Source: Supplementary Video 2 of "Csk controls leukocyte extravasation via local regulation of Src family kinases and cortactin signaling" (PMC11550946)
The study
The authors delete C-terminal Src kinase (Csk), a negative regulator of Src family kinases, in mouse endothelial cells and test what this does to vascular permeability and to leukocyte behaviour in inflamed vessels.

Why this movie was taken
It is an illustrative intravital recording of a postcapillary venule in the cremaster muscle of a living, anaesthetised Csk iECKO mouse (inducible, endothelial-specific knockout, tamoxifen daily for 5 days). Inflammation was induced by intrascrotal IL-1β 4 h before the muscle was prepared for imaging. A companion video shows a Csk lox/lox control. Single greyscale panel, apparently transmitted light; no fluorescent marker is mentioned. Upright microscope, 40x objective, recorded at 10 frames/s; no clock is printed, and about half of the file's 599 frames are repeats. Scale bar 25 µm. Venules chosen for analysis were unbranched and 20 to 30 µm in diameter.

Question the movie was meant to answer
How do leukocytes behave inside and around an inflamed venule when the endothelium lacks Csk?

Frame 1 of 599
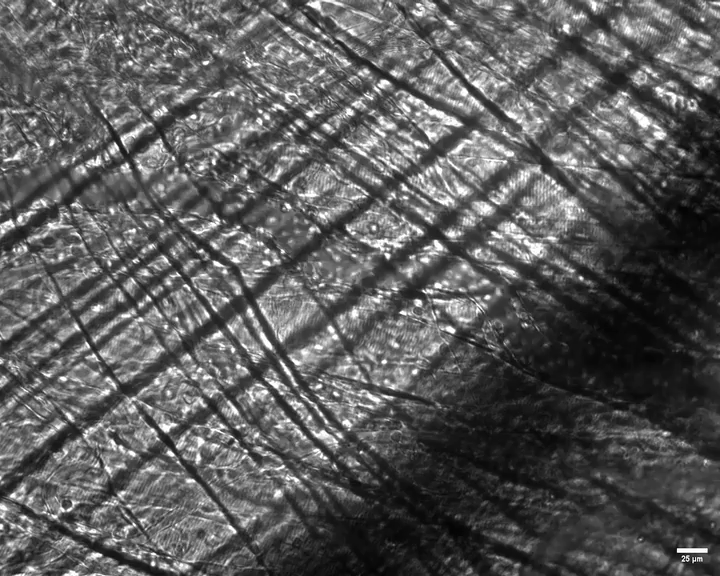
The cremaster is a thin sheet of skeletal muscle, and here its crossing fibres, some showing fine sarcomere striations, surround a postcapillary venule that runs obliquely through the tissue as a smoother band. Venules like this are the main exit site for leukocytes. IL-1β makes the endothelium display selectins, ICAM-1, VCAM-1 and chemokines, so passing leukocytes, mostly neutrophils at this stage in other studies, are captured, roll, arrest through integrins, crawl and cross the wall.

Csk normally restrains Src family kinases by phosphorylating their inhibitory C-terminal tyrosine. Endothelial cells lacking it should have more active Src kinases, which can act on VE-cadherin junctions and on signalling downstream of ICAM-1. The experiment asks whether that changes leukocyte adhesion or passage through the wall, and the knockout is confined to endothelium, so the leukocytes themselves should retain Csk.

The venule already appears inflamed: many small, rounded, refractile bodies, probably leukocytes, lie within or over its course, with similar ones in the nearby tissue. The fairly even lumen between them would fit red cells blurred by flow. A single frame cannot separate rolling from arrested cells, or prove that those outside have emigrated, and overlying muscle fibres hide parts of the wall.

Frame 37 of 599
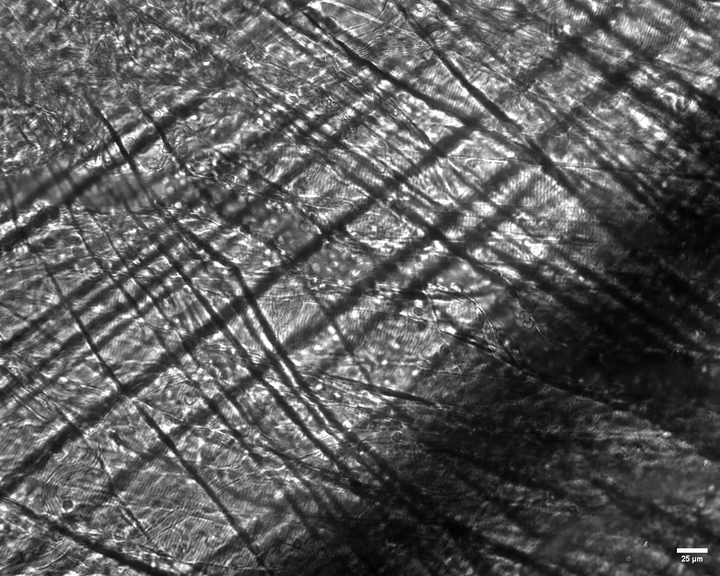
Leukocytes are rolling along the venule wall, and their direction now shows which way blood runs: every cell that can be followed moves from the deeply shaded edge of the muscle through the middle segments towards the opposite side. At the recorded 10 frames/s this interval lasts 3.6 s, and the rollers cover about 9 to 15 µm/s. Undisturbed venules of this size in other work carry blood at well over 1 mm/s in midstream (PMC4396399), so these cells are being held back some hundredfold. Repeated bonds at the wall, probably to endothelial selectins, explain that best. The red cells behind them stay blurred.

The ring-like outlines grouped in the middle segment are therefore mostly different cells from the small bright spots seen at the start, because a roller crosses that stretch within a few seconds.

Rounded cells outside the lumen, including one well away from the venule, keep their places. Interstitial leukocytes in other studies crawl only micrometres per minute, so stillness over 3.6 s says nothing about whether they are motile. No cell is seen crossing the wall.

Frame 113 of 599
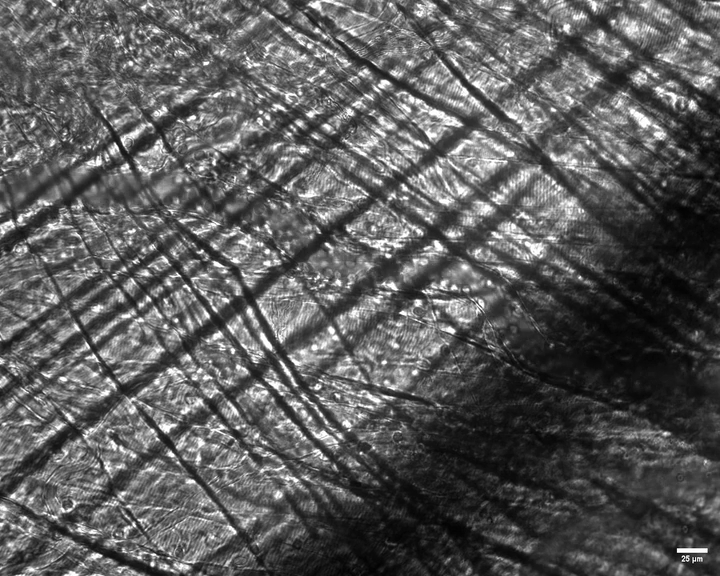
Leukocytes keep rolling along the wall, and individual cells can be followed. In the upstream segment, between the shaded muscle and the crossings, rounded cells follow one another in short files along one wall, each advancing about 1.5 µm per frame, or roughly 14 µm/s, while the red-cell stream stays a blur. Cells this slow are probably held by selectin bonds that form at their front and break at their rear. The file changes in number and spacing because its members travel at different speeds, not because cells arrest.

In the middle segment the rollers on that same side slow to about 8 µm/s, while those on the opposite wall keep near 14 µm/s. This could reflect locally denser ligand or lower shear, but the vessel also bends here. The fainter rings crowding the segment are newly arrived cells, so their appearance is not a sign of activation.

The distant tissue cell stays put, but a few small rings elsewhere over the muscle come and go. Some are probably cells drifting in fluid over the preparation, so not every round body outside the vessel is an emigrated leukocyte. No wall crossing is visible.

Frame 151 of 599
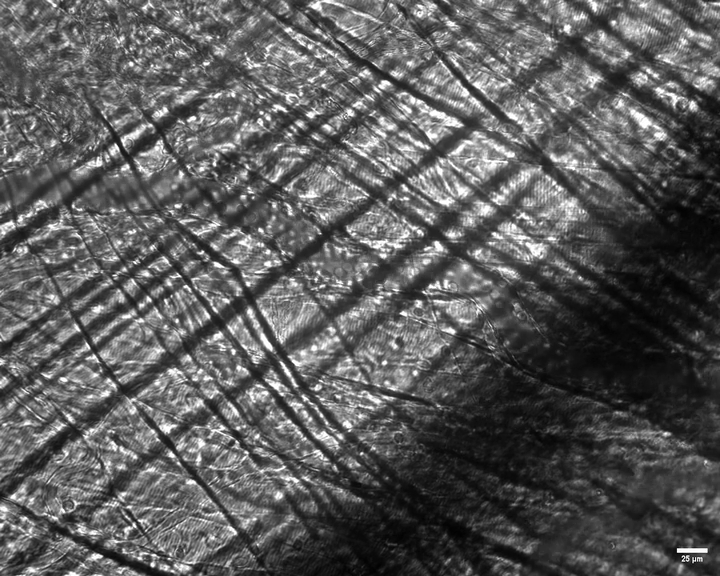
Rolling continues without pause, and the traffic is uneven. Over these 3.8 s, bright round cells in the upstream segment form a short row along one wall, thin out, appear more widely across the lumen and line the wall again, as successive cells enter from the shaded side and leave towards the middle segment. Those along the wall move at about 15 µm/s, and those farther down the vessel at about 9 to 13 µm/s. This is far too fast for crawling and far too slow for free flow, so selectin-bonded rolling is the likely state of most cells that can be resolved.

The ring-shaped cells in the middle segment are distinct again because others have rolled in, so the earlier fading was not a lasting change.

Intravital studies usually call a leukocyte adherent only after about 30 seconds without moving. No luminal cell that I can follow halts even for a second or two here.

The distant tissue cell still holds its place, and no leukocyte visibly crosses the endothelium.

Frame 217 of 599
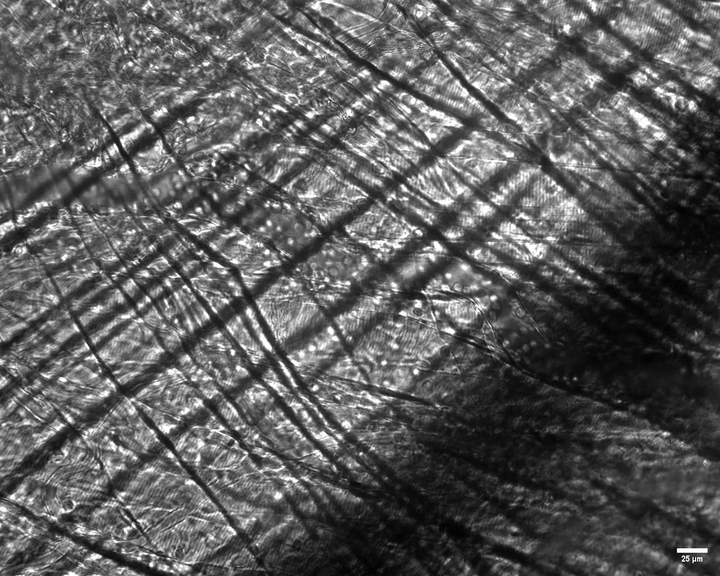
Leukocyte traffic along the wall is heavy, particularly in the middle segment, where about 15 successive rollers can be followed along one wall during these 6.6 s. The endothelium slows them, probably through selectins, but lets them go: they travel at about 14 µm/s there and about 10 to 12 µm/s elsewhere, always away from the shaded muscle. The fuller view at the end, with cells on both sides and across the vessel face, is therefore a passing wave and not a gathering of arrested cells.

Bright-centred and ring-shaped cells lie side by side, which fits leukocytes at different depths around a tubular wall. Those seen across the lumen move at similar speeds, about 12 to 15 µm/s, so most are probably rolling on its near or far surface and not passing freely as I suggested earlier.

The muscle beside the vessel hardly changes, so focus is not the main cause of the rise. No cell is seen passing through the endothelium, and this brief wave cannot be attributed to Csk loss.

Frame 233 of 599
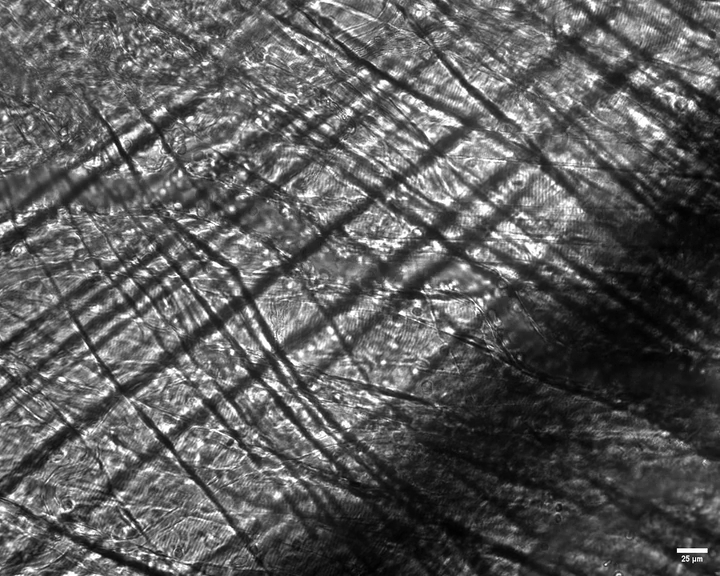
Leukocytes in the upstream segment now roll as a slow file. Three or four round cells sit close together along one wall throughout this 1.6 s interval, but the row is not fixed: its members advance together at about 6 to 9 µm/s, roughly half the usual speed here, and cover some 8 to 12 µm. Denser selectin bonds, perhaps with early integrin engagement, could slow them. Crowding or a local drop in shear would also do so.

Over the same time, rollers on the opposite wall of the middle segment keep moving at about 14 µm/s, so the slowing is local and flow through the vessel has not dropped. Fewer cells stand out there by the end because the members of the earlier wave roll on at their own speeds and are not at once replaced. No sudden clearance or mass detachment is needed to explain the thinning.

Several round cells beside the venule stay put, and none visibly crosses its wall.

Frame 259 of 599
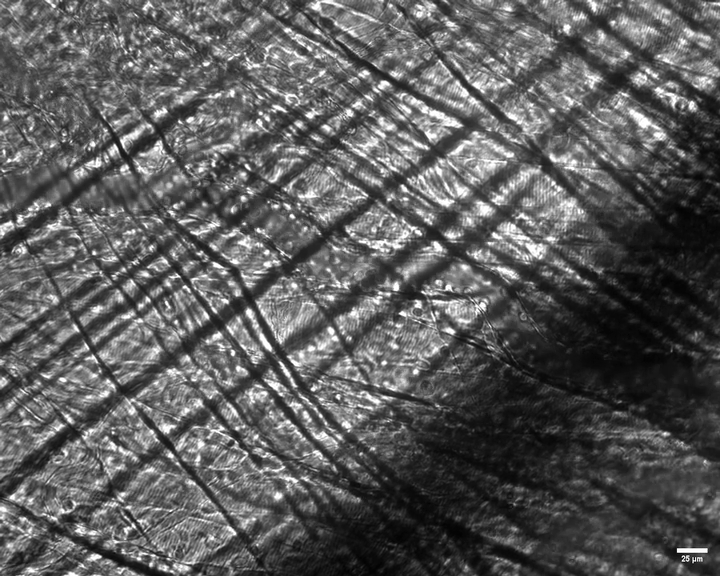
The rolling population is being renewed from upstream. Over 2.6 s the members of the slow file move on and other cells enter the same stretch from the shaded side, so the recurrence of a row there is a stream of successive cells and not the old row coming back into view. They roll at about 11 µm/s, a little faster than the file did, which suggests that the slowing was temporary.

In the middle segment, ring-shaped cells give way to a scatter of small bright ones as rollers pass through at about 11 to 13 µm/s. Recurrent rows along one wall would fit locally dense selectin or favourable flow, although this is also a stretch where the overlying muscle leaves the wall easy to see.

Some stationary cells beside the venule flicker between bright spots and darker rings while the tissue gives a slight twitch about 2.5 times a second, probably from breathing, so ring shape by itself is not activation.

Turnover in the lumen shows rolling and no arrest, and no wall crossing is visible.

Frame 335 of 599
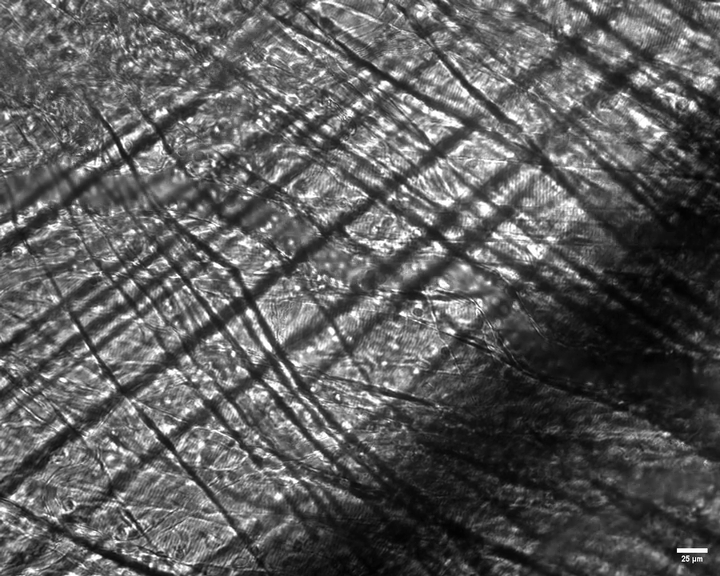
The endothelium now briefly detains single leukocytes among the rollers. Over these 7.6 s, one cell on the wall of the upstream segment slows from about 5 µm/s to only 1 to 2 µm/s and stays almost in place for some 3 s. A second, at the opposite wall in the stretch downstream of the first wide crossing, rolls in and then holds its position for about 3 s. Bonds dense enough to stall a cell, perhaps helped by early integrin engagement, would produce this. By the end the upstream cell is moving off, so for that cell the hold does not mature into lasting adhesion. The downstream site still shows a bright body, but others pass over it and I cannot be sure it is the same cell.

Around them most leukocytes keep rolling at roughly 7 to 16 µm/s, overtaking the held cells, so flow has not dropped.

Outside the lumen, a bright cell close beside the wall of the middle segment appears to shift by about 4 µm while neighbouring tissue stays fixed. That pace suits a leukocyte crawling in the tissue, but it was not seen leaving the vessel. None visibly crosses the wall.

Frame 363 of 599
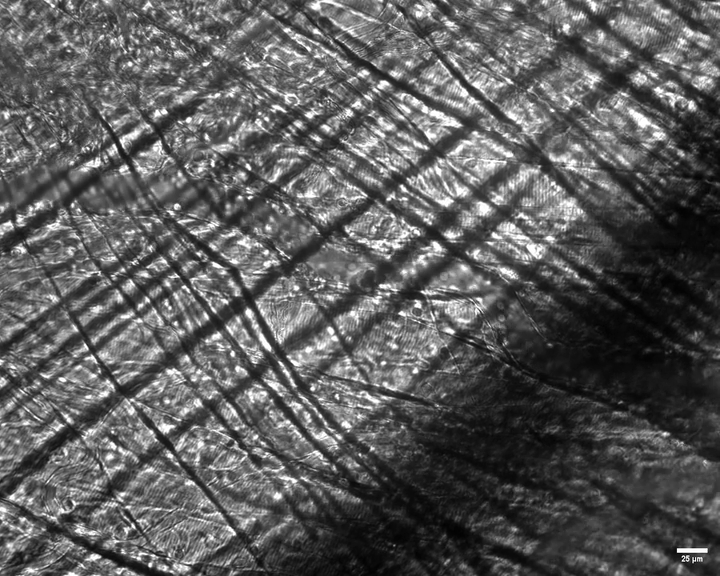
Leukocytes continue to roll along the wall, and the upstream stall I described leaves no lasting group behind it. During these 2.8 s, bright cells in the upstream segment again pass through at about 16 µm/s, and those farther down the vessel at about 10 to 13 µm/s, so the rolling endothelium there has returned to its usual turnover. At the downstream site where a cell was held, a bright body is still present while others roll past. If it is the same cell, the endothelium has held it for about 6 s, still well short of the usual 30 s criterion for adhesion.

Cells beside the venule alternate between bright spots and dark rings while staying in place, in step with the small regular twitch of the tissue, probably from breathing. Cells in the lumen change position steadily from frame to frame, so their filling and thinning is real movement.

The red-cell stream stays blurred, so flow continues. Round cells standing sharply beside the vessel were not seen leaving it and are not evidence of emigration.

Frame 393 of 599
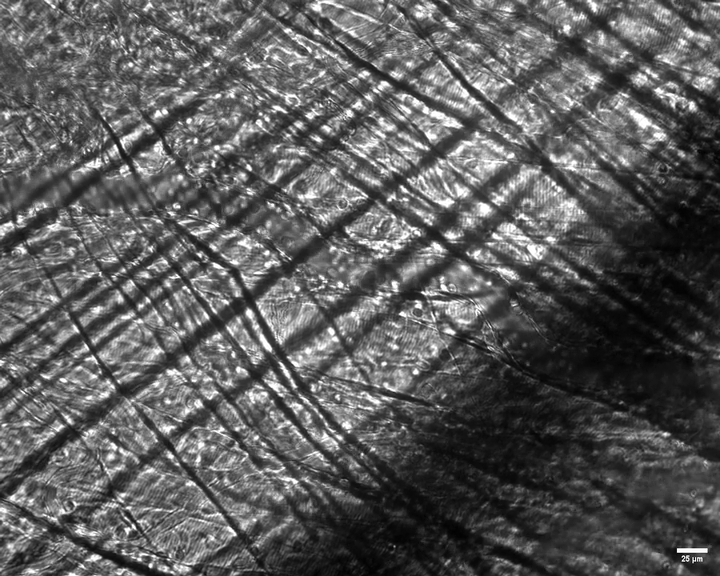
The venule is passing a fresh group of rolling leukocytes. In the middle segment five or six cells travel in a close train along one wall at about 12 µm/s during these 3 s, and in the upstream segment successive cells pass faster, near 18 µm/s. All move away from the shaded muscle. Such trains could form when cells arrive in pulses, or when one slowed cell holds up or helps capture those behind it.

Farther downstream, small clusters of round cells appear against the blurred red-cell stream, change spacing and are replaced. This is the same rolling traffic seen where the overlying fibres leave the lumen visible, rather than a separate population.

A bright body still marks the downstream wall where a cell was held earlier, so one cell may be lingering there for about 9 s, although passing rollers make its identity uncertain. Round cells outside the wall that soften and sharpen at the same spot are stationary. No leukocyte visibly crosses the endothelium.

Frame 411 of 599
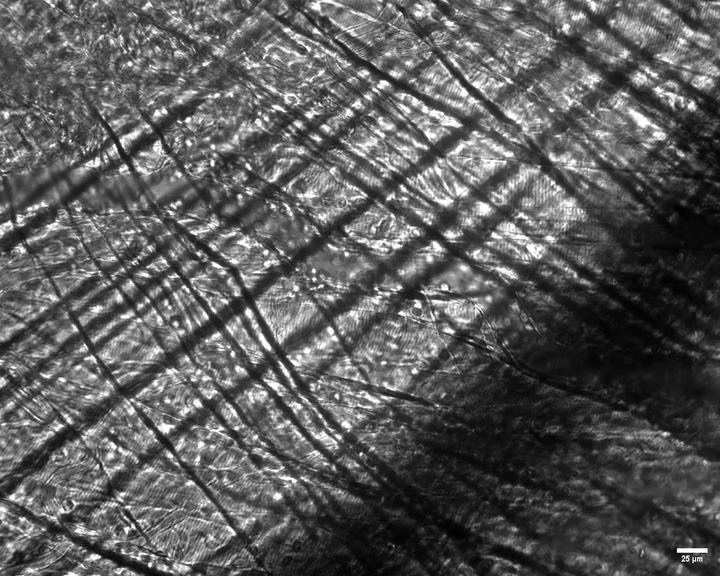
The train of leukocytes is now spread along the middle segment, where more rollers can be followed at once than in most earlier intervals. Over these 1.8 s they move at about 12 µm/s along one wall and about 6 µm/s along the other. In the upstream segment about three cells at a time line the wall and advance at roughly 10 µm/s, slower than the cells just before them. The endothelium is therefore braking cells to different degrees at neighbouring sites, probably by differences in bond number or local shear.

The sparse look of some stretches at the end, such as the one downstream, comes from cells having rolled on. The tissue beside the vessel changes too little for focus to explain it.

A stationary round cell over the muscle swells from a small bright spot into a ring in place, which fits the slight regular twitch of the tissue and not a response of that cell. No arrest lasting long enough to score, and no wall crossing, is visible.

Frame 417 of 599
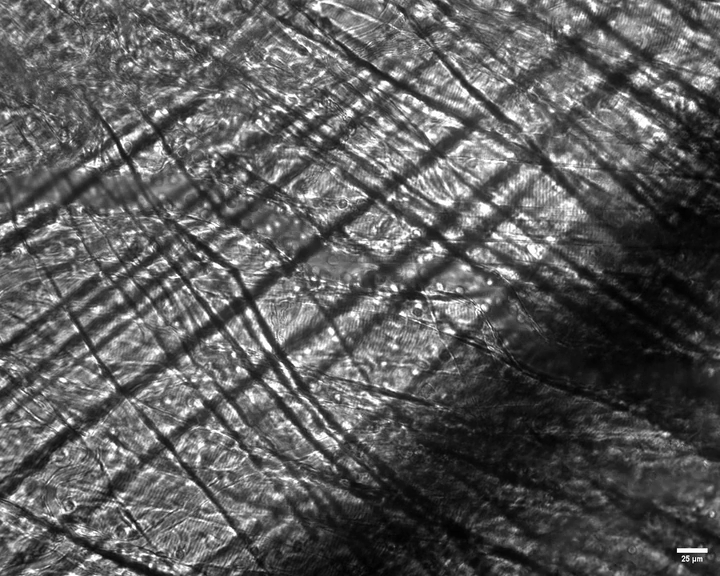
The venule wall carries many of the same leukocytes as a moment ago. This interval lasts only 0.6 s, in which a cell rolling at 10 to 20 µm/s moves 6 to 12 µm, or about one cell diameter. The round cells that stand out in the middle and upstream segments are thus mostly earlier rollers shifted a little along the wall, with perhaps one or two new arrivals. No burst of recruitment by the endothelium is needed to explain them.

The stationary cell over the muscle that had swollen into a ring shrinks back to a small bright spot in place. The tissue twitches at about 2.5 times a second, so a change this quick in an immobile cell is optical. Positions in the lumen, which advance in one direction, are the better guide to what the leukocytes are doing.

Red cells remain blurred by flow, and neither firm arrest nor wall crossing is visible.

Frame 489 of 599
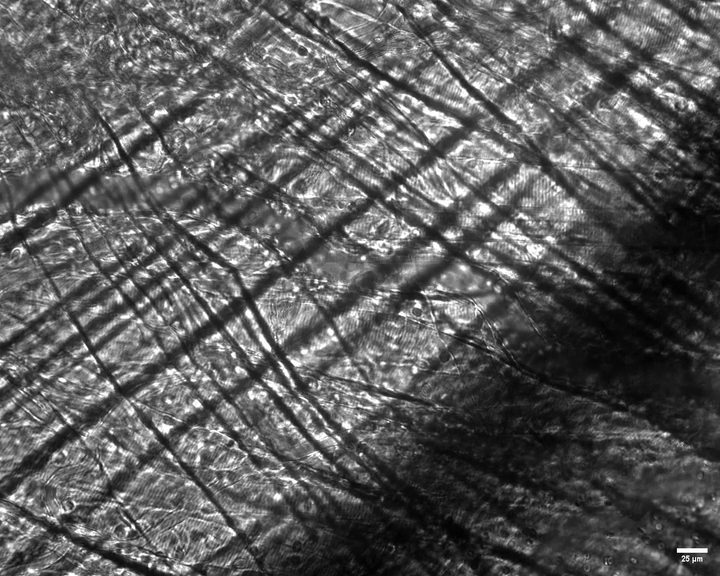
Rolling continues, but fewer leukocytes now come through the upstream segment. During these 7.2 s its wall carries on average less than one trackable cell at a time, and after the first seconds it is nearly empty apart from a single roller near the end, although the cells that do pass still travel at about 13 µm/s. The middle segment stays busier for longer, with rollers at about 11 to 14 µm/s, because it still holds cells that entered earlier. Supply from upstream has probably dipped; flow itself has not, since speeds are unchanged and the red-cell stream stays blurred. A few cells on the bend of the middle wall slow to about 1 µm/s for roughly a second or more.

The downstream site that had held a bright body loses it in the first half of the interval, so if one cell was held there, it stayed for no more than about 15 s.

Many small dark-rimmed bodies now appear over muscle far from the vessel and pass within a second or so. They are probably blood cells drifting in the fluid above the tissue, not emigrated leukocytes. No leukocyte visibly crosses the wall.

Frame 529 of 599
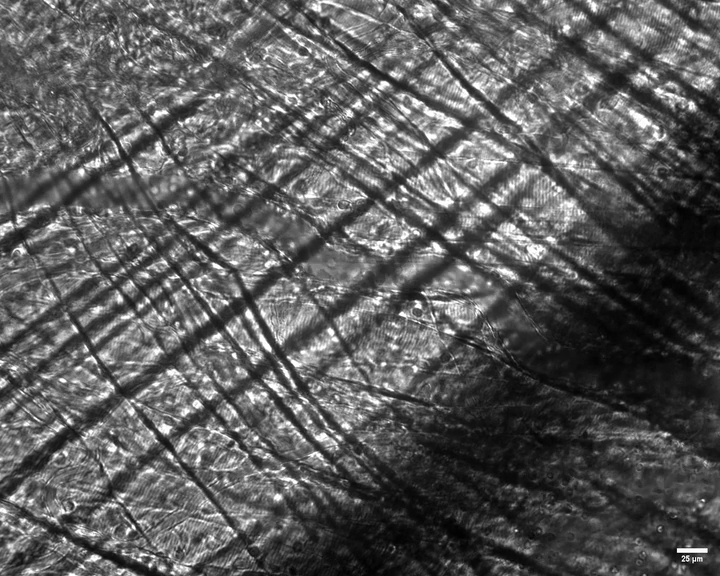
The endothelium keeps leukocytes rolling at an undiminished pace, although the upstream supply stays low. Over these 4 s the upstream wall carries fewer than one trackable cell at a time, yet those cells move at about 14 µm/s, and others in the middle and downstream stretches at about 8 to 14 µm/s. A close group in the downstream segment near the crossings is made of cells that passed through the middle segment earlier and have rolled on with the flow. On the bend of the middle wall one cell pauses for about 1 s and then moves off.

A ring-shaped cell beside the middle segment stays close to one place over the muscle although its outline changes. It was not seen leaving the vessel. Smaller dark-rimmed bodies elsewhere over the muscle keep passing, as drifting blood cells would.

Flow persists, and neither lasting adhesion nor wall crossing is visible, so the Csk-deficient endothelium has not built a visible adherent layer here. This venule alone cannot show whether Csk loss is the reason.

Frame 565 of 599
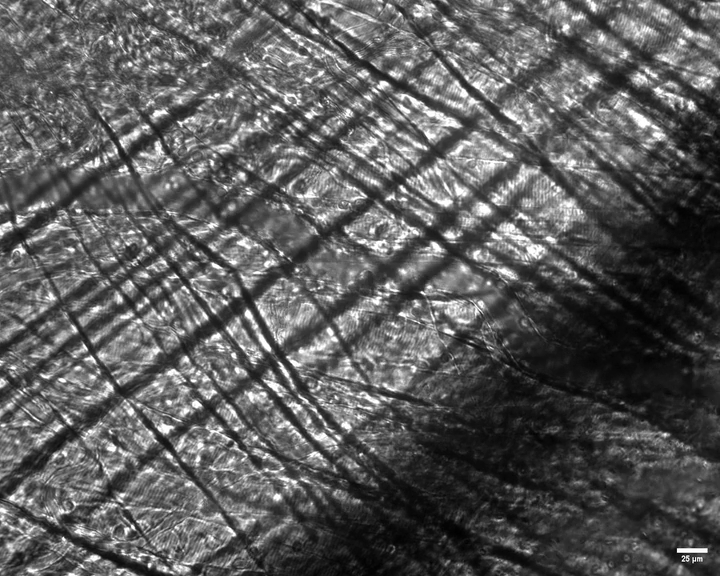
Leukocytes still roll through the venule without staying. In these 3.6 s the upstream wall again carries less than one trackable cell at a time, moving at about 17 µm/s, while a string of five or so cells passes along one wall of the middle segment at about 15 µm/s. The downstream stretch receives them as sets of one to three bright round cells with different spacing each time, seen against the blurred red-cell stream. Their repeated appearance there needs no special capture site, because the same stream of rollers is simply passing where the overlying muscle leaves the lumen easy to see.

The ring-shaped cell beside the middle segment is still at its place over the muscle, though less distinct. Its fading is therefore a change of outline and not a departure. Small dark-rimmed bodies continue to drift over tissue far from the vessel. No arrest or wall crossing is visible.

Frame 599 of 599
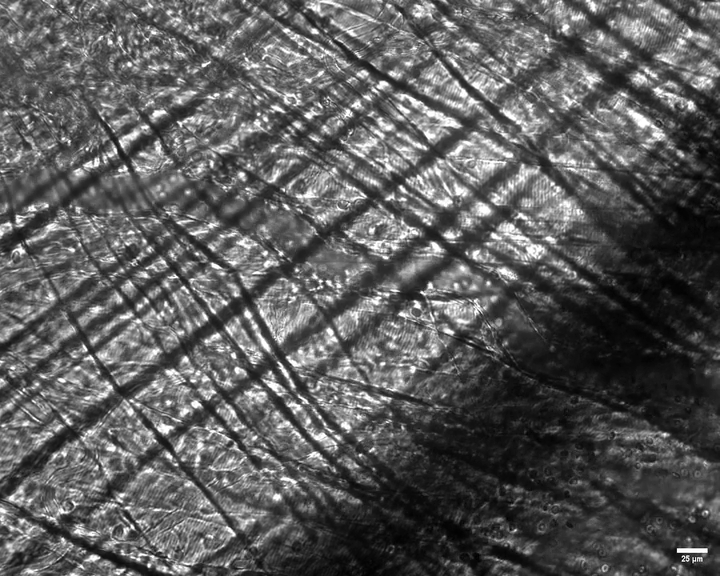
The venule ends the recording still rolling leukocytes along its wall, with the upstream supply partly restored. In these 3.4 s about two cells at a time again line the upstream wall at roughly 14 µm/s, and a row of small bright cells forms along the same side of the middle segment as rollers arrive at about 11 µm/s. The opposite wall is nearly empty. Such a one-sided shift is hard to explain by focus and probably reflects which side of the vessel the incoming cells happened to be captured on.

Over tissue far from the venule, many small bodies drift and tumble, showing ring-shaped faces and thin rod-like edges. That disc shape, and a width of about 6 µm, identifies them as probable red cells floating in the fluid over the muscle, perhaps from a small bleed elsewhere. They are not leukocytes and do not show leakage from this vessel.

Across the movie the endothelium slows many leukocytes and releases them again. A few stall for seconds, but I find no cell that meets the usual 30 s criterion for adhesion, and none is seen crossing the wall.

